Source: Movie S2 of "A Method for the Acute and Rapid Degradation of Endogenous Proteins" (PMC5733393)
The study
The authors develop Trim-Away, in which an antibody against a chosen protein is put into cells together with extra TRIM21, an antibody receptor and ubiquitin ligase, with the aim of sending the antibody-bound protein for degradation. Here the target is Eg5, a microtubule motor protein involved in spindle assembly.

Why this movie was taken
It tests the specificity of the Eg5 experiment. One isolated mouse oocyte (FVBn strain) in meiosis I, overexpressing TRIM21 and already injected with anti-Eg5 antibody, was given time to assemble its microtubules under these conditions and was then microinjected with mRNA encoding Eg5-mEGFP. Magenta: microtubules (mCherry-MAP4). Green: Eg5-mEGFP made from the injected mRNA. Chromosomes are not shown. Single panel, live confocal imaging at 37°C. The printed clock is hours:minutes, from 00:00 to 04:30, with about 10 min between frames (inferred from 28 frames); what time zero marks is not stated. No scale bar is visible.

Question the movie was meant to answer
After the Eg5-mEGFP mRNA is injected, does the organisation of the microtubules change, and if so how, when, and in what relation to the green signal?

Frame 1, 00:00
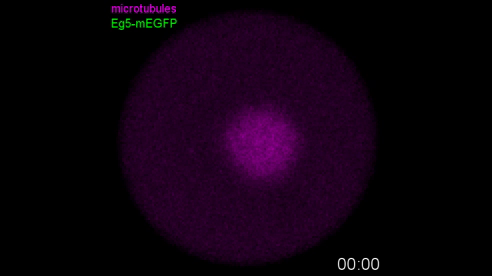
This mouse oocyte in meiosis I has to build a bipolar spindle without centrioles. In such oocytes, many acentriolar microtubule-organising centres and chromatin nucleate a microtubule ball. Eg5, a tetrameric kinesin-5, crosslinks antiparallel microtubules and slides them apart, helping the ball extend and its organising centres sort into two poles. When Eg5 is blocked, the microtubules typically stay collapsed in a rounded, monopolar array. Here the anti-Eg5 antibody should have recruited TRIM21 to endogenous Eg5 and sent it to the proteasome. Newly translated Eg5-mEGFP now asks whether loss of Eg5 alone accounts for the defect. Because antibody and TRIM21 may persist, the new protein probably has to outpace its own degradation.

At present the oocyte shows no spindle axis or poles. mCherry-MAP4 is concentrated in a compact, roughly round mass near the cell centre, about a quarter of the cell's diameter, with only weak signal in the surrounding cytoplasm. Its soft, grainy texture shows no resolvable fibres. That fits an unextended microtubule ball lacking Eg5, but an early ball soon after nuclear envelope breakdown, or MAP4 not yet bound to polymer in the former nuclear region, could look similar. No Eg5-mEGFP is detectable, so translation has not yet yielded visible protein, and the endogenous Eg5, being unlabelled, cannot be judged here.

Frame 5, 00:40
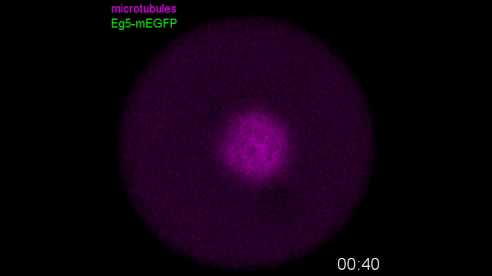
The microtubule array stays round and apolar for these 40 minutes, but it appears to become slightly denser. The mCherry-MAP4 signal rises gradually, most clearly by 00:40, while the ball keeps its width or shrinks a little. Probably more polymer is being nucleated, or the existing microtubules are being packed together, without the outward sliding that would lengthen the array. In other spindles, minus-end-directed motors and crosslinkers such as dynein and HSET pull microtubules inward when Eg5 is missing, which would fit here, but this movie does not show them. More MAP4 on the same polymer, or a small focus shift, could also contribute.

Eg5-mEGFP is still undetectable. The injected mRNA has either not yielded enough protein to see, or the remaining antibody and TRIM21 are removing it as it is made. The slight compaction therefore precedes any visible rescue protein, and the persistent lack of an axis gives a baseline for judging later change. A slow, normal early ball remains possible.

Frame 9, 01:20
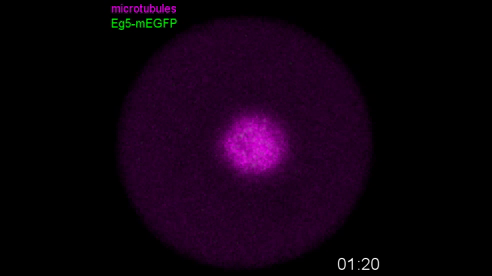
Eg5-mEGFP is beginning to accumulate on the microtubules. A few specks appear inside the ball at 01:00, more at 01:10, and by 01:20 they spread across it, with almost none in the cytoplasm. It is not simply mCherry-MAP4 leaking into the other channel, because regions of equal MAP4 brightness carry about four times more Eg5-mEGFP at 01:20 than at 01:10. Translation is therefore probably outpacing removal by the remaining antibody and TRIM21, and the new motor concentrates where it finds microtubules to bind. Only protein above the display's black level can be seen, so some may have bound earlier.

The array itself becomes steadily denser and sharper-edged: its bright core narrows by about a tenth since 00:40, while its summed MAP4 signal rises by about 40%, more than packing alone would give. Continued nucleation, or more MAP4 binding, probably adds to inward packing. This trend began before any detectable Eg5-mEGFP, so it cannot readily be credited to the rescue protein. The ball remains round, without axis or poles: any Eg5 present is probably still too scarce, or too recently bound, to drive visible elongation.

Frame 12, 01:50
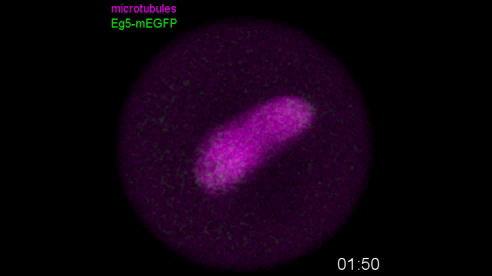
The microtubule ball abruptly breaks symmetry and stretches into an elongated, probably bipolar array. It is still round at 01:30, then becomes a lopsided spindle-like body by 01:40 and a long, blunt-ended one by 01:50, roughly doubling its length to over half the cell's diameter. It also narrows, with a slight waist, which argues against a rod merely rotating into view. mCherry-MAP4 is about a fifth dimmer in the array by 01:50, but its sum over the array rises by about a third. Existing microtubules are therefore probably sliding apart while some polymer or MAP4 is added, unless more of the array has entered the focal plane.

Eg5-mEGFP lies right across the array until 01:40. By 01:50 it has sorted toward both ends: it falls to about a third in the middle, where MAP4 falls by less than a third, and rises at the ends, with weak specks in the cytoplasm. The motor is thus really redistributing, perhaps carried outward with the sorted microtubules. Its appearance just before elongation fits new motor crossing a threshold where outward sliding overcomes inward forces. In control oocytes the apolar ball lengthens gradually (PMC12457643), so this sudden extension makes a slow, normal ball less likely, but timing alone cannot exclude it.

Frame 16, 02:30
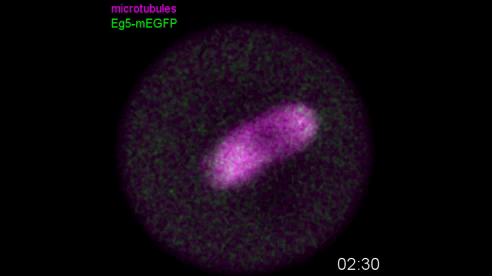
Having broken symmetry, the microtubule array now holds its axis and consolidates instead of elongating further. Its less compact end frays, with a small tuft jutting out at 02:00 and a ragged edge until 02:20, then becomes rounded by 02:30, leaving the array slightly shorter. Probably stray microtubules or organising centres are being drawn back into a forming pole as inward, pole-focusing forces come to balance Eg5's outward sliding, although a slight tilt could also shorten it. mCherry-MAP4 becomes concentrated in the two end regions, with a dimmer middle, strengthening the bipolar reading. Chromosomes may occupy that middle, but they are not shown.

Eg5-mEGFP climbs steadily, both on the array, most strongly toward its ends, and throughout the cytoplasm. Synthesis therefore continues to exceed removal, leaving a growing pool off the spindle. Because motor keeps rising while length does not, Eg5 abundance alone probably no longer sets spindle length.

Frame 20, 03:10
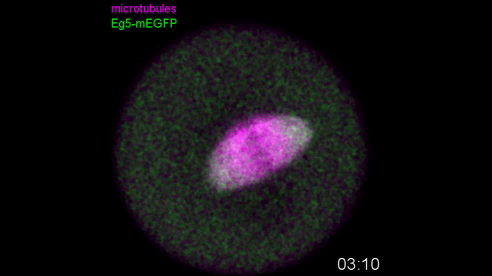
The bipolar array pulls in and thickens into a compact spindle. Until 03:00 it shortens by about a sixth and broadens into a barrel, with mCherry-MAP4 densest in its two end regions. At 03:10 the ends dim and narrow, the outer one most, while the middle broadens by about half and MAP4 moves into two bands flanking a slightly dimmer equator. Microtubules are probably building up or being stabilised on either side of the unseen chromosomes while minus ends are gathered inward. In other spindles, dynein with NuMA and HSET do this focusing. The tapered shape is seen in a single frame, so it may be a passing state, or tilt may have brought a different part of the spindle into the plane.

Eg5-mEGFP about doubles in the cytoplasm and keeps rising on the spindle, where both end regions stay roughly twice as bright as the middle. With MAP4 now dimmer at the ends, that enrichment stands out as two poles beyond the MAP4-rich middle. This fits the polar binding or transport known for Eg5 elsewhere. The spindle nonetheless stays shorter than at 02:30, so more motor again brings no sustained lengthening.

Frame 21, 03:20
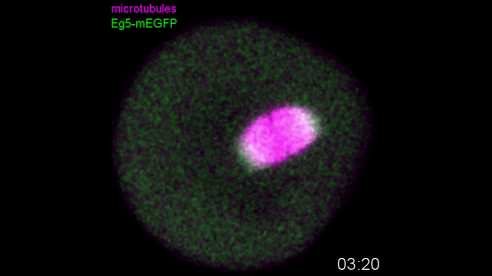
The spindle abruptly compacts into a shorter, denser barrel and starts to move toward the cortex. Its length falls by about a fifth, while mCherry-MAP4 brightens to the top of the display range, so the real rise is at least what is seen. Inward forces probably pack the polymer more tightly, perhaps with added nucleation or tighter MAP4 binding. Shortening alone would leave the spindle's centre in place or shift it only half as far: the inner pole advances by about 13% of the oocyte's diameter and the outer pole by about 4%, carrying the centre outward by about 9% in ten minutes. The cortex bulges ahead of the outer pole, so the gap between them hardly changes.

Fast outward movement with a cortical bulge is what mouse oocytes show when Cdk1 inactivation starts anaphase I and cytoplasmic actin propels the spindle (PMC6168559). Early anaphase is therefore likely, but neither actin nor chromosome separation can be checked here. The ends are broad again, so the taper at 03:10 did not last. Small paired clefts in MAP4 mark the equator, possibly where unseen chromosomes exclude microtubules. Eg5-mEGFP brightens at both poles, forming caps beyond the MAP4-rich body, while its cytoplasmic signal rises only slightly.

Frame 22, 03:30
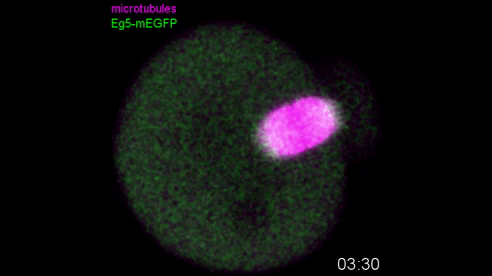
The oocyte has begun an asymmetric division, probably extruding its first polar body. The cortex folds inward on either side of the spindle, so the slight bulge seen earlier becomes a distinct protrusion. In mouse oocytes, this usually accompanies anaphase I, when actomyosin remodels the cortex around the spindle. That strengthens the earlier anaphase suggestion, though chromosome separation remains unseen.

The spindle keeps moving outward at the same pace, by another 9% or so of the oocyte's diameter in ten minutes. Both poles now shift by a similar distance while its length barely changes, so this step is pure translocation, and the leading pole enters the protrusion. In other mouse oocytes, actin-driven movement at this stage pushes the cortex out (PMC6168559), which fits here. The protrusion's weak signal may reflect a thin or out-of-focus region rather than exclusion of Eg5-mEGFP, since mCherry-MAP4 is weak there too.

The MAP4-rich barrel stays dense, its equatorial clefts softening. Eg5-mEGFP still caps both poles, now with fine fibre-like fringes. The restored bipolar array is thus apparently competent to support division, although rescue by Eg5 still rests mainly on timing and localisation.

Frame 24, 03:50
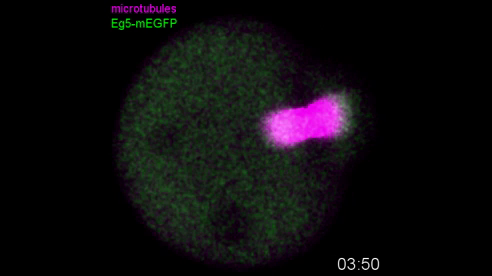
The spindle abruptly loses much of its Eg5-mEGFP as the division advances into probable anaphase. Between 03:30 and 03:40 the signal at both poles roughly halves above the cytoplasm and stays low at 03:50, while mCherry-MAP4 at those ends hardly changes. A focus shift is therefore not the easiest explanation, though MAP4 is at the display's ceiling over most of the spindle. In frog extract spindles Cdk1 phosphorylation strengthens Eg5's grip on microtubules (PMC2592692), and in human cells PP2A-B55 removes the equivalent mark at mitotic exit (PMC5431654). Falling Cdk1 activity would thus release the motor here too, though this movie does not report it. The cytoplasmic level also falls slightly, so new synthesis no longer visibly raises the pool.

Meanwhile the spindle is probably becoming a central spindle squeezed by the cleavage furrow. It narrows by about a third at its middle, and by a fifth to a quarter in each half, while its length barely changes. The half inside the protrusion slims first, at 03:40, and the half in the oocyte follows by 03:50, leaving a dumbbell with a waist near the protrusion's neck. Cortical indentations flank it, so actomyosin constriction is a likely cause; antiparallel bundling could add to it. MAP4 through the waist shows that cytokinesis is incomplete. Without lengthening there is no sign of strong anaphase B sliding, and chromosomes remain unseen.

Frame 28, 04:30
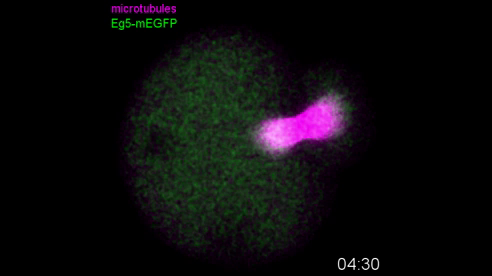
The oocyte is slowly carrying its asymmetric division into probable telophase, with the furrow tightening around a persistent central spindle. The waist of the array narrows by about a fifth over 40 minutes, most of it by 04:10, while the dark clefts flanking it make the protrusion more distinct. mCherry-MAP4 stays strong through the waist, so bundled microtubules still bridge the two halves and abscission is not seen. The array lengthens only slightly as it pivots, with its inner end settling deeper into the cytoplasm. Modest midzone sliding could contribute, but so could tilt.

Eg5-mEGFP partly returns at the inner pole, rising by about 40%, while the outer pole stays near its reduced level. At the waist it is no brighter than in the cytoplasm, so little of the motor appears to sit on the bridging bundle, where antiparallel overlaps would be expected.

Overall, the round array began to elongate about 30 minutes after Eg5-mEGFP became clearly visible and was bipolar about 40 minutes after, then supported probable polar body extrusion. This favours loss of Eg5 as the cause of the defect, though a no-rescue control is needed and chromosome segregation remains unseen.

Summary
The acentriolar mouse oocyte must turn a microtubule ball into a bipolar spindle. Eg5 is known to assist by sliding antiparallel microtubules apart against inward forces. After anti-Eg5 and TRIM21 treatment, microtubules stayed round and apolar from 00:00 to 01:30, becoming denser by 01:20. Eg5-mEGFP appeared as specks on the ball at 01:00 to 01:10 and across it by 01:20, so translation was probably outpacing any remaining degradation. The ball broke symmetry by 01:40 and had roughly doubled its length by 01:50, when Eg5-mEGFP sorted toward both ends. The spindle then shortened and broadened while Eg5-mEGFP rose, so inward forces probably came to balance sliding. At 03:20 it compacted and began moving to the cortex, and its outer pole entered a protrusion at 03:30. At 03:40 the polar Eg5-mEGFP roughly halved. From 03:40 to 04:30 the array narrowed at a waist, fitting probable anaphase-to-telophase and polar body extrusion. Completed abscission was not seen.

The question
Yes, microtubule organisation changes: a round array becomes elongated and bipolar between 01:30 and 01:50, about 20 to 40 minutes after Eg5-mEGFP is clearly present on it at 01:10. The frames at 00:00 and 01:20 show the apolar state, 01:40 and 01:50 the transition, and 03:10 a bipolar spindle with Eg5-mEGFP at its poles. The movie answers the descriptive question clearly, although signal below the display's black level is invisible, so the protein may have appeared earlier. It answers the specificity question only partly. The order fits rescue by Eg5, but one oocyte without a no-rescue control cannot exclude delayed spontaneous assembly, and neither endogenous Eg5 nor chromosomes are visible.

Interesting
1. The ball elongates when the spindle carries only about a fifth of its later maximum of visible Eg5-mEGFP, and further increases bring no sustained lengthening. Bipolarisation may need only a threshold of motor, with length then set by opposing forces. However, losing one Kif11 gene copy severely impairs elongation in mouse oocytes (PMC12457643), so the threshold may not be low in absolute terms, and unlabelled Eg5 may contribute. Confidence is moderate. Titrating the mRNA, and adding Eg5 or HSET inhibitors at different times, would test this.

2. The spindle stays near the centre until 03:10, then its centre moves outward by about a fifth of the oocyte's diameter by 03:40, beginning as it shortens. Migration triggered by Cdk1 inactivation at anaphase is known to compensate for failed earlier migration (PMC6168559), so late bipolarity may have left this second phase to do the work. The movement is fairly certain in this plane; its cause is not. Actin and chromosome imaging, cyclin B reporters and untreated controls would help.

3. Eg5-mEGFP is enriched at both ends from 01:50, then roughly halves there at 03:40 while MAP4 at the ends hardly changes. Loss of Cdk1 phosphorylation may release it, as in other cells (PMC2592692, PMC5431654). Confidence in the drop is fairly high and in its cause low, since focus and MAP4 display saturation limit the comparison. Phosphosite mutants of Eg5, photobleaching and image stacks could separate these.

